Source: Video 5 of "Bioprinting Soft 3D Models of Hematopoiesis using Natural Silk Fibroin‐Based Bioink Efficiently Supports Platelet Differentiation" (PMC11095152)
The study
The authors mix human haematopoietic stem and progenitor cells into a soft ink of silk fibroin, gelatin and alginate, print it, culture the cells with thrombopoietin towards megakaryocytes (the cells that make platelets), and image them in the transparent gel.

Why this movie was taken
It belongs to the live volumetric imaging of samples in the last phase of differentiation (Videos 5-7 are cited together). The view is a single 3D rendering in a white bounding box; green surfaces are computer-rendered from fluorescence. The marker is most likely CD61, a megakaryocyte and platelet surface protein, labelled with a FITC-conjugated antibody; the movie caption does not say, and live samples were also stained for CD41. Imaging was by confocal microscope in a custom live-imaging chamber. The individual objects are not labelled. No clock or scale bar is visible in the supplied frames, and the frame interval is not given.

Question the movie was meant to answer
How do the shape and size of megakaryocytes late in differentiation behave over time inside the printed gel?

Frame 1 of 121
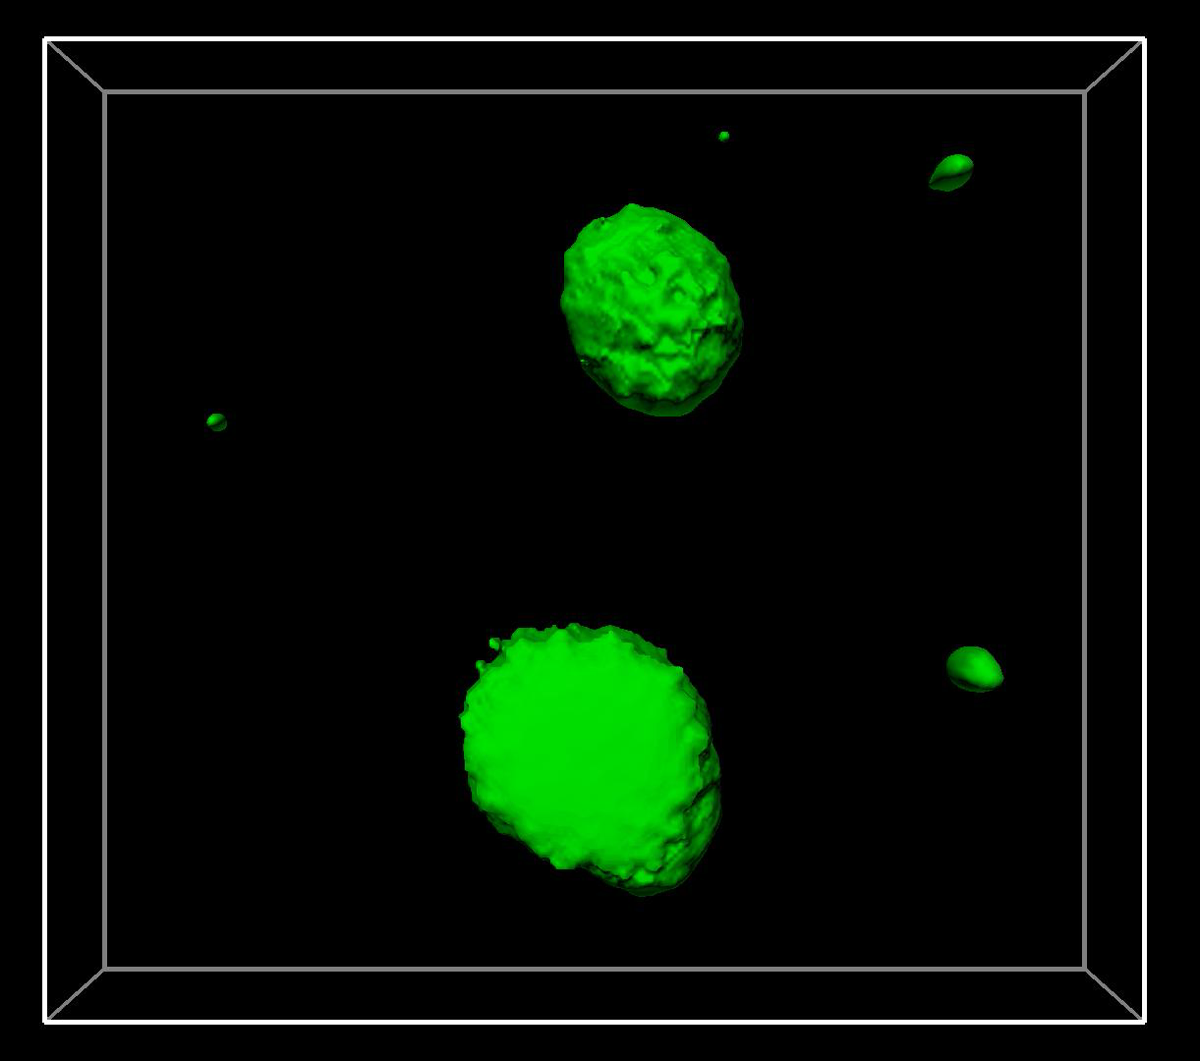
Human blood progenitors, printed in a soft silk fibroin, gelatin and alginate gel, have been driven by thrombopoietin towards becoming megakaryocytes, the cells that make platelets. In marrow and in culture, such cells copy their DNA without dividing, enlarge, and build a reserve of internal membrane continuous with the surface. Microtubules and actomyosin later push that membrane out as long proplatelets, whose tips release platelets. The movie asks whether late-stage cells held in gel keep their form or remodel it. The rendered surface probably follows CD61, the β3 integrin subunit that pairs with CD41 as the fibrinogen receptor, so it outlines plasma membrane rather than nucleus or cytoskeleton.

At the start, two large, separate bodies, most likely megakaryocytes, are compact and slightly oval, and neither has extended a proplatelet. Their knobbly surfaces could reflect membrane folds or small blebs, though uneven staining would render similarly. The larger one shows a broad flat face, probably where the imaged volume cuts it, so its full size is uncertain. Four much smaller, smooth bodies lie apart from them; they may be platelet-like particles, cell fragments or stained debris, and nothing yet shows that these cells released them.

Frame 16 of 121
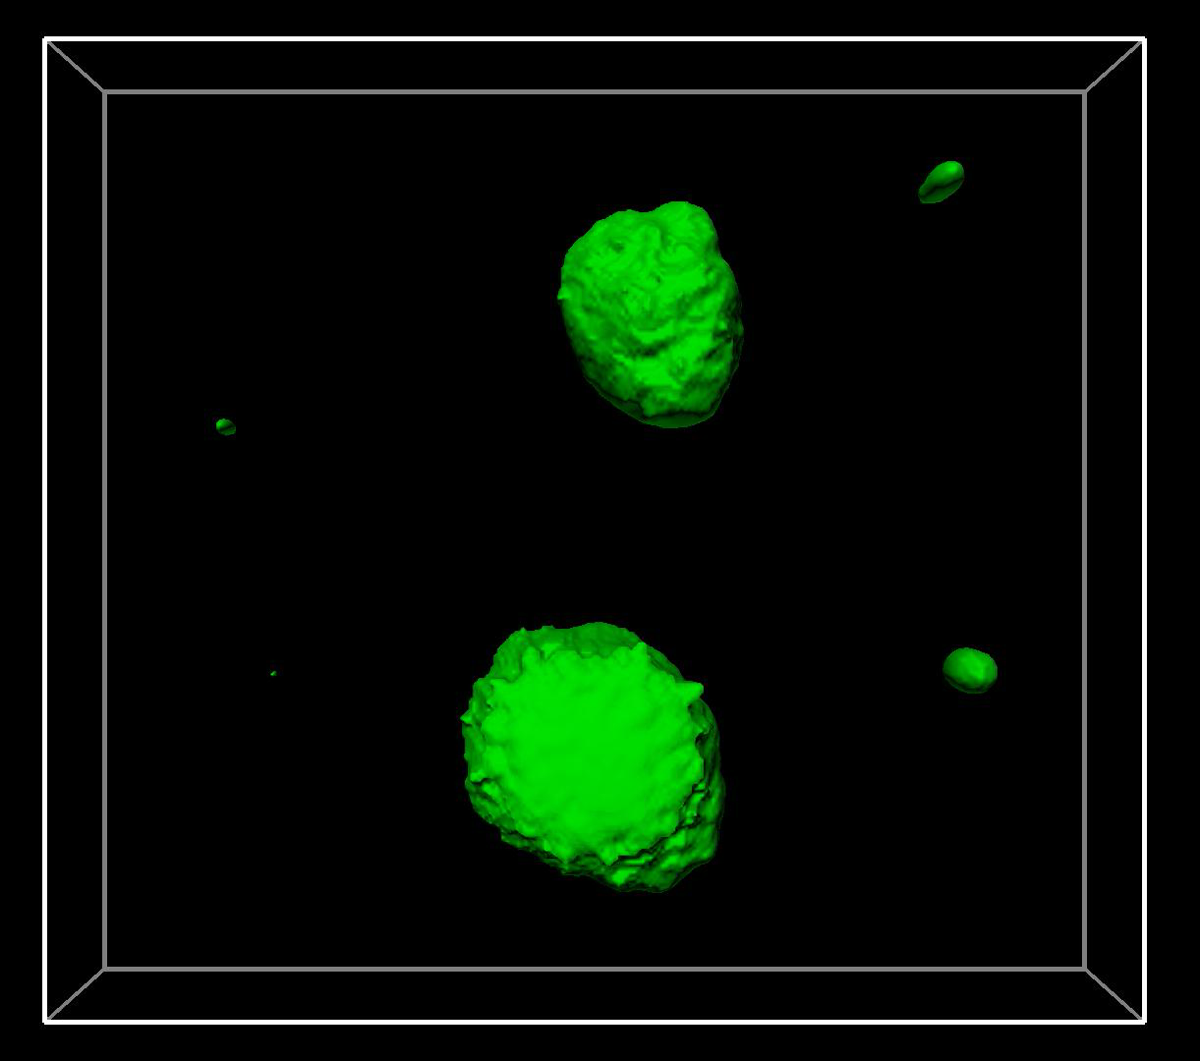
The smaller megakaryocyte has begun to change shape. It stayed a smooth-edged oval for most of the interval, then late on bulged into a broad, blunt lobe at the end facing away from its larger neighbour, with a shallow notch beside it. A local weakening of the actomyosin cortex, letting internal pressure push membrane outward, or actin-driven protrusion could do this; the membrane marker cannot separate them. The lobe is far too short and wide to call a proplatelet, and whether it lasts is not yet known.

The larger megakaryocyte keeps its overall outline while small knobs along its edge rearrange from frame to frame, at a scale where membrane ruffling and rendering noise look alike. Its flat face narrows, consistent with less of the cell reaching the imaging boundary, so this is not evidence of shrinkage.

The two larger small bodies persist, but the tiniest specks come and go away from both cells, so they are probably signal near the detection threshold rather than released platelets.

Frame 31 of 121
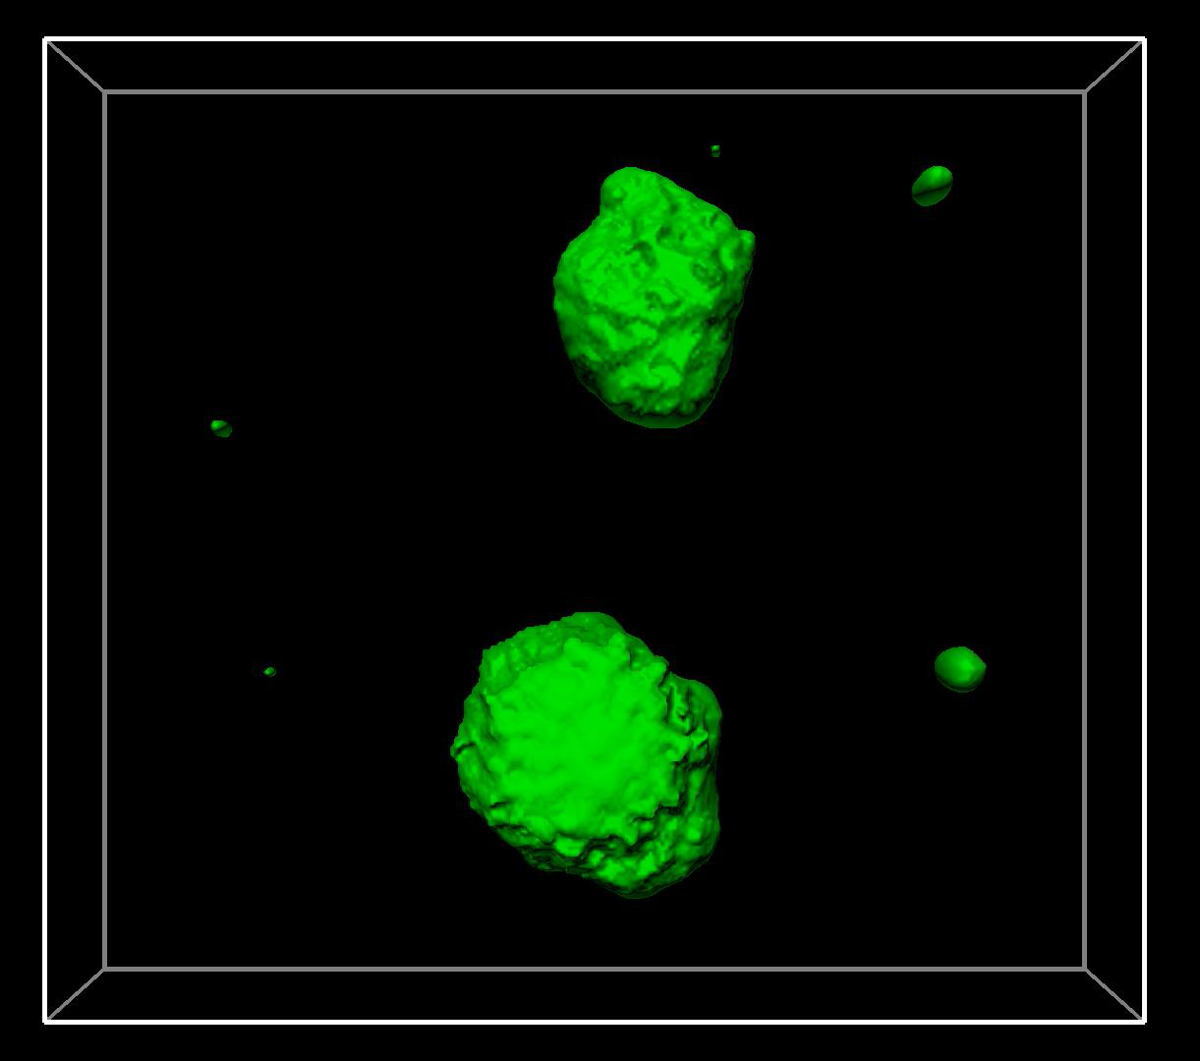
The smaller megakaryocyte keeps remodelling one end, so the earlier lobe was the start of sustained activity rather than a passing flicker. Its far end first broadens to one side into a shoulder. A blunt lobe then pushes out beside it, clearest late in the interval, leaving a sloping edge between two corners. The end facing its neighbour barely moves, so the cell lengthens by protruding at one pole rather than by migrating, and its outline grows by nearly a fifth. Successive blebs at neighbouring weak spots in the cortex, or a shifting zone of actin-driven protrusion, could both do this. Neither outgrowth has the slender shaft of a proplatelet. A tiny stalked bud stands out for one frame from the flank nearer its neighbour, so small protrusions are not confined to the far end.

The larger megakaryocyte now changes shape too: a rounded bulge appears on one flank around mid-interval and persists, with a notch above it. Both cells can therefore deform locally within the gel, though total volume cannot be judged from an outline. Specks near the smaller cell come and go without visible detachment, so they are not evidence of platelet release.

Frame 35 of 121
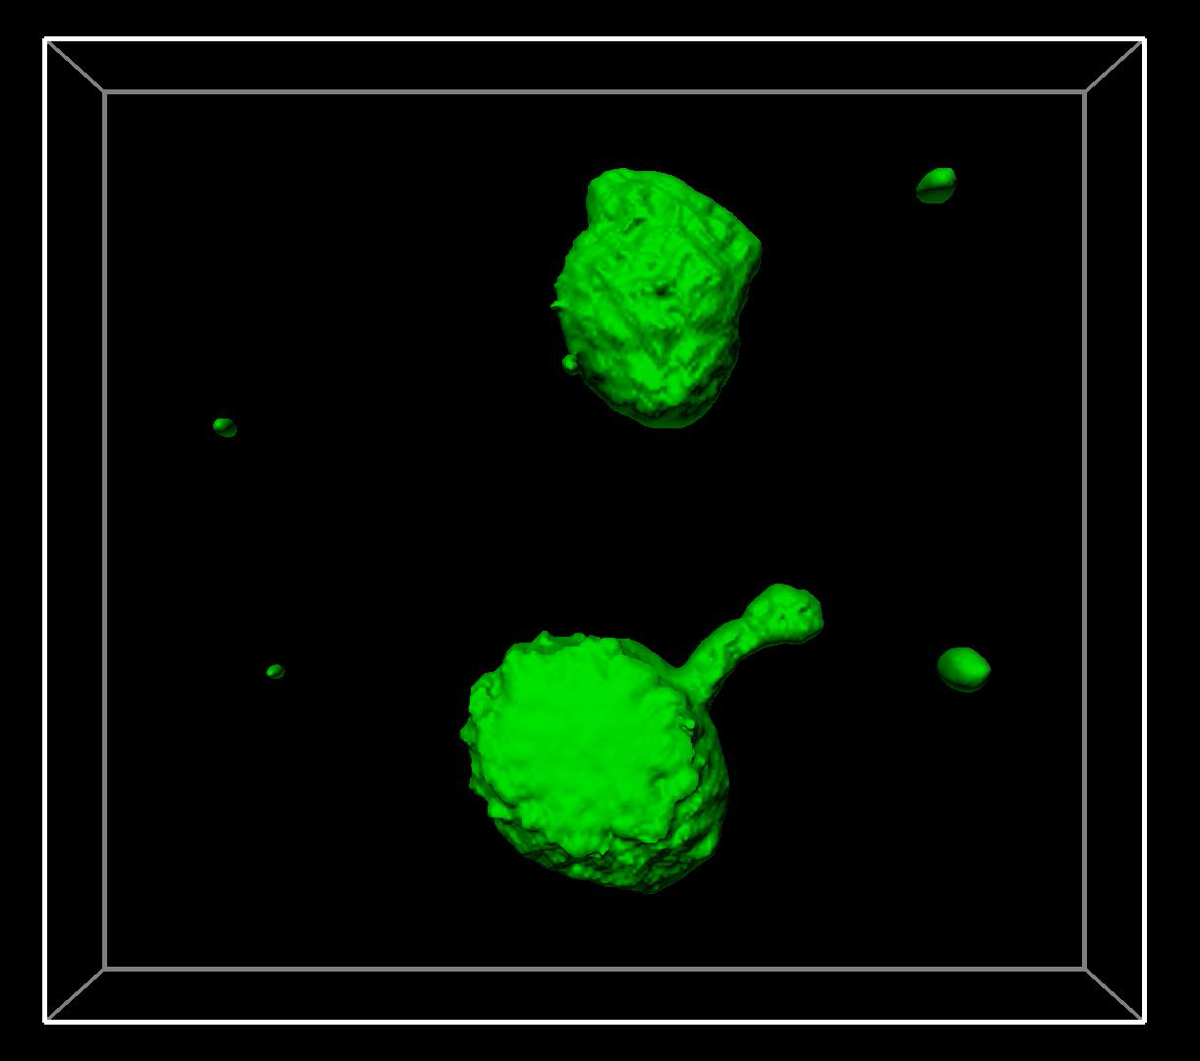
The larger megakaryocyte has put out what is probably an early proplatelet, the first process here with the right form: a curved shaft, slightly over half the cell body's width in length, ending in a swollen tip. It arises where the flank bulge sat. That bulge held nearly steady until the last step, when it gave way to the shaft, so it may have been the initiation site. In cultured megakaryocytes, sliding microtubules drive elongation, drawing on reserve membrane, and microtubules loop back within the bulbous tip (PMC6194603); the surface marker cannot show either here. The unknown frame interval hides the growth rate. The cell's flat, cut face also widens by about half in the same step, so the cell probably shifted in depth, and a process swinging into the imaged depth remains possible.

The tip remains attached, so no platelet has been released. The cell body's rounded shoulder flattens as the process appears, perhaps because material moved outward or because of that shift.

The smaller megakaryocyte keeps its two-cornered far end without making a shaft.

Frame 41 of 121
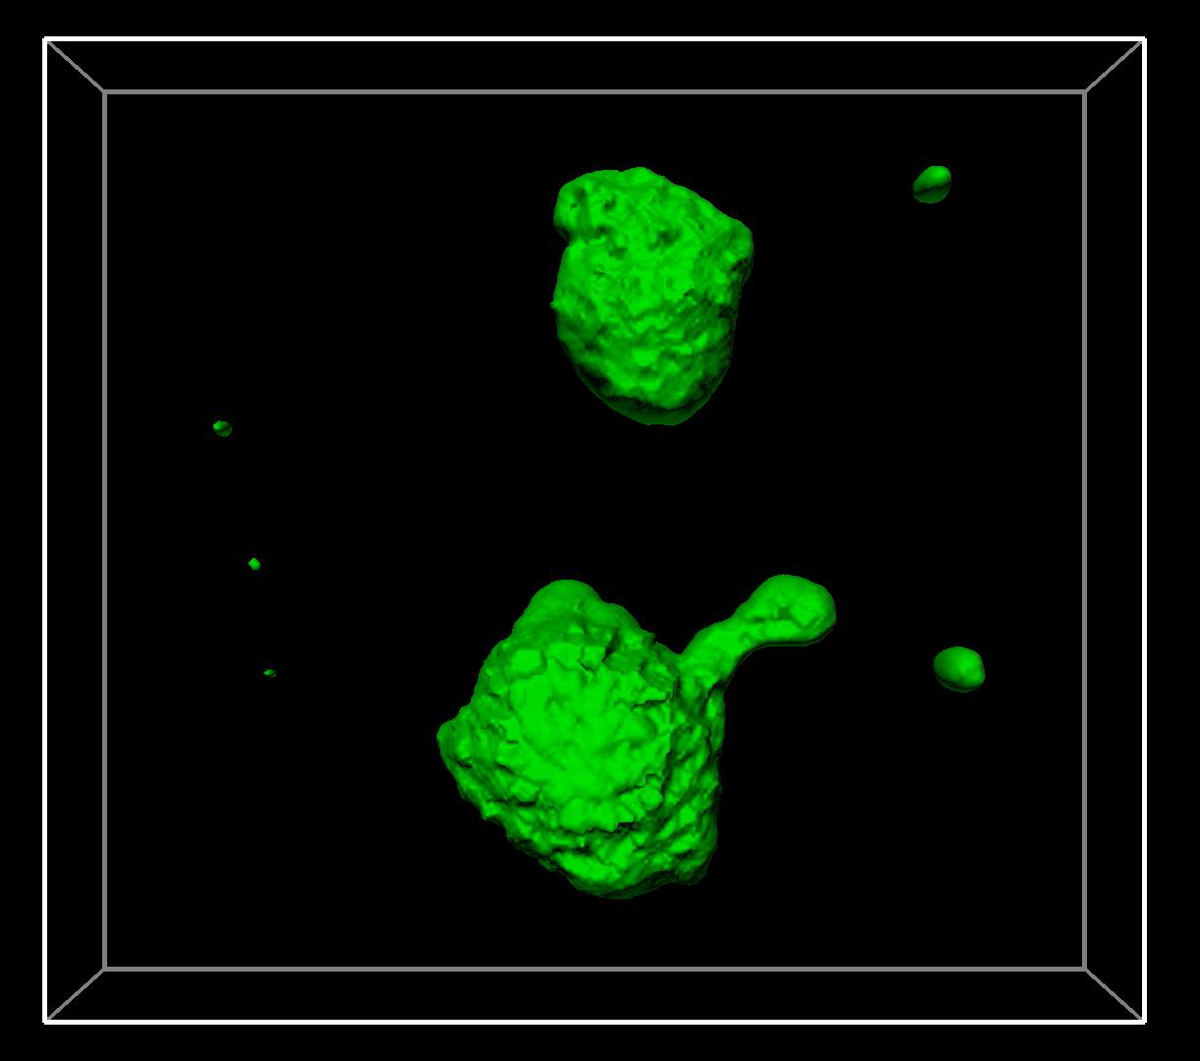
The larger megakaryocyte holds its probable proplatelet, then changes abruptly in the last step. Until then the process keeps its curve, swollen tip and attachment, and barely lengthens after its sudden appearance, which makes a passing bleb less likely. A pause in microtubule-driven elongation would fit, though the membrane marker cannot test that.

Beside its base, a smooth, rounded lobe appears for one frame and is then lost, where the cell's shoulder sat before the process appeared. In the last step a larger lobe returns there and a pointed corner projects from the flank opposite the process. The process also thickens, by about half in outline area, and the cell body's outline enlarges by about a fifth. Blebs, new processes or membrane spreading could do this. However, the cut, flat face shrinks sharply in the same step, so parts of the cell may have shifted into the imaged depth rather than grown. The isolated bodies do not swell, arguing against a global rendering change.

The smaller megakaryocyte pushes one far corner sideways into a blunt, notched lobe, still without a shaft. No fragment visibly detaches from either cell.

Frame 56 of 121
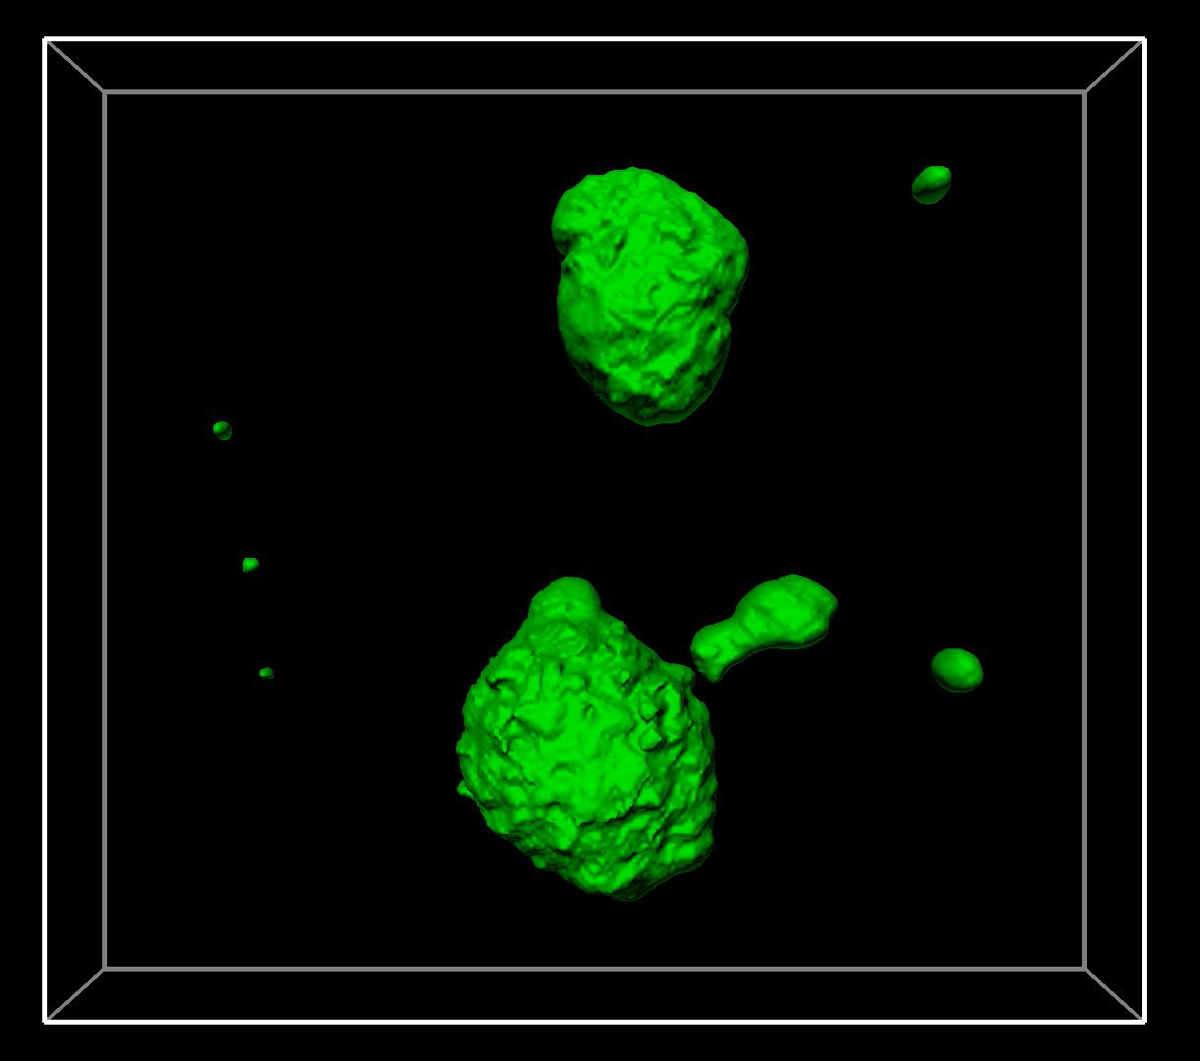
The larger megakaryocyte has probably shed its process as a proplatelet fragment. The shaft stays joined through the first half of the interval, narrows abruptly at its base to a thread, and a clear gap opens. A fine neck then rejoins the two for one frame, just before the gap returns. Either a tether too thin to be rendered still linked them, or a small stub on the parent touched the broken end, so the exact moment of severing is uncertain. The free piece keeps its swollen tip and gains a smaller end where it broke, giving an unequal dumbbell much larger than the isolated small bodies. In other systems, megakaryocytes shed such large fragments, which later divide into platelets (PMC7614665), so this is probably an intermediate. Local actomyosin constriction or membrane tension could sever the neck; neither is visible here. The piece barely drifts, so the gel or a tether may hold it.

At about the same time, the pointed corner on the opposite flank retracts, favouring a transient protrusion there. The lobe facing the neighbour persists and narrows into a knob, possibly a second process starting. The smaller megakaryocyte reshapes its far corners and notches its side, but makes no shaft.

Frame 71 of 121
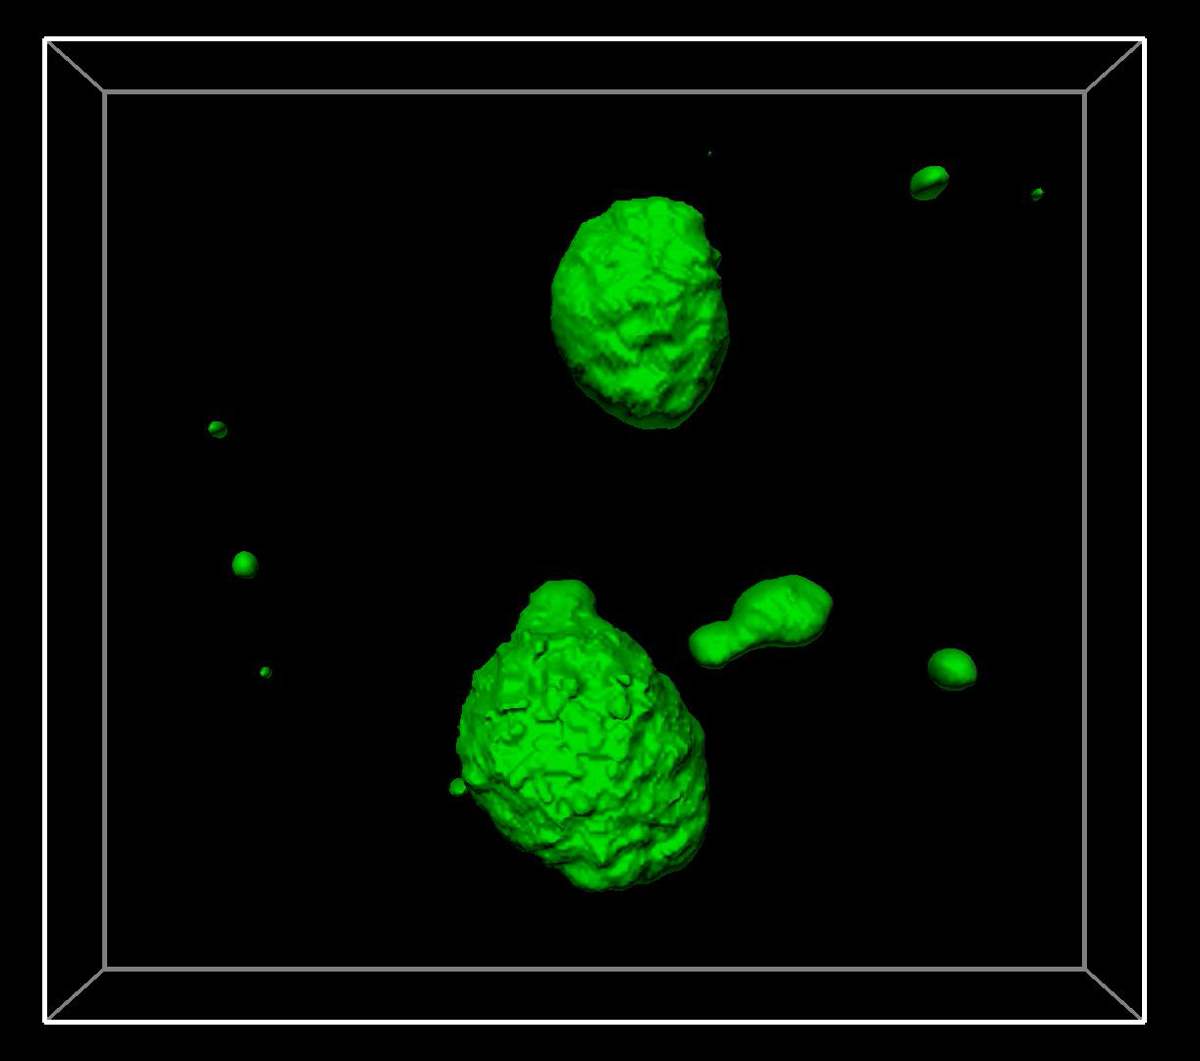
The smaller megakaryocyte withdraws its far-end protrusions and returns to a compact oval. The corner lobes and side notch soften first, then the whole far end draws back around mid-interval and stays back, while the end facing its neighbour holds still. Its outgrowths were therefore reversible, more like large blebs or actin-driven lobes than early proplatelets. Actomyosin contraction, rebuilt under the bulging membrane, probably pulled them in, though a tilt in depth could also shorten the outline.

The dumbbell fragment stays separate from the larger megakaryocyte, which strengthens the case for severing. Its broken end changes from pointed to rounded, as expected if tension relaxes and the membrane has sealed, and the stub left on the parent's flank is lost early. The fragment neither divides nor drifts clearly.

The parent's knob persists without elongating, so it is not yet a second proplatelet. A distant speck enlarges and persists, but no cell visibly released it.

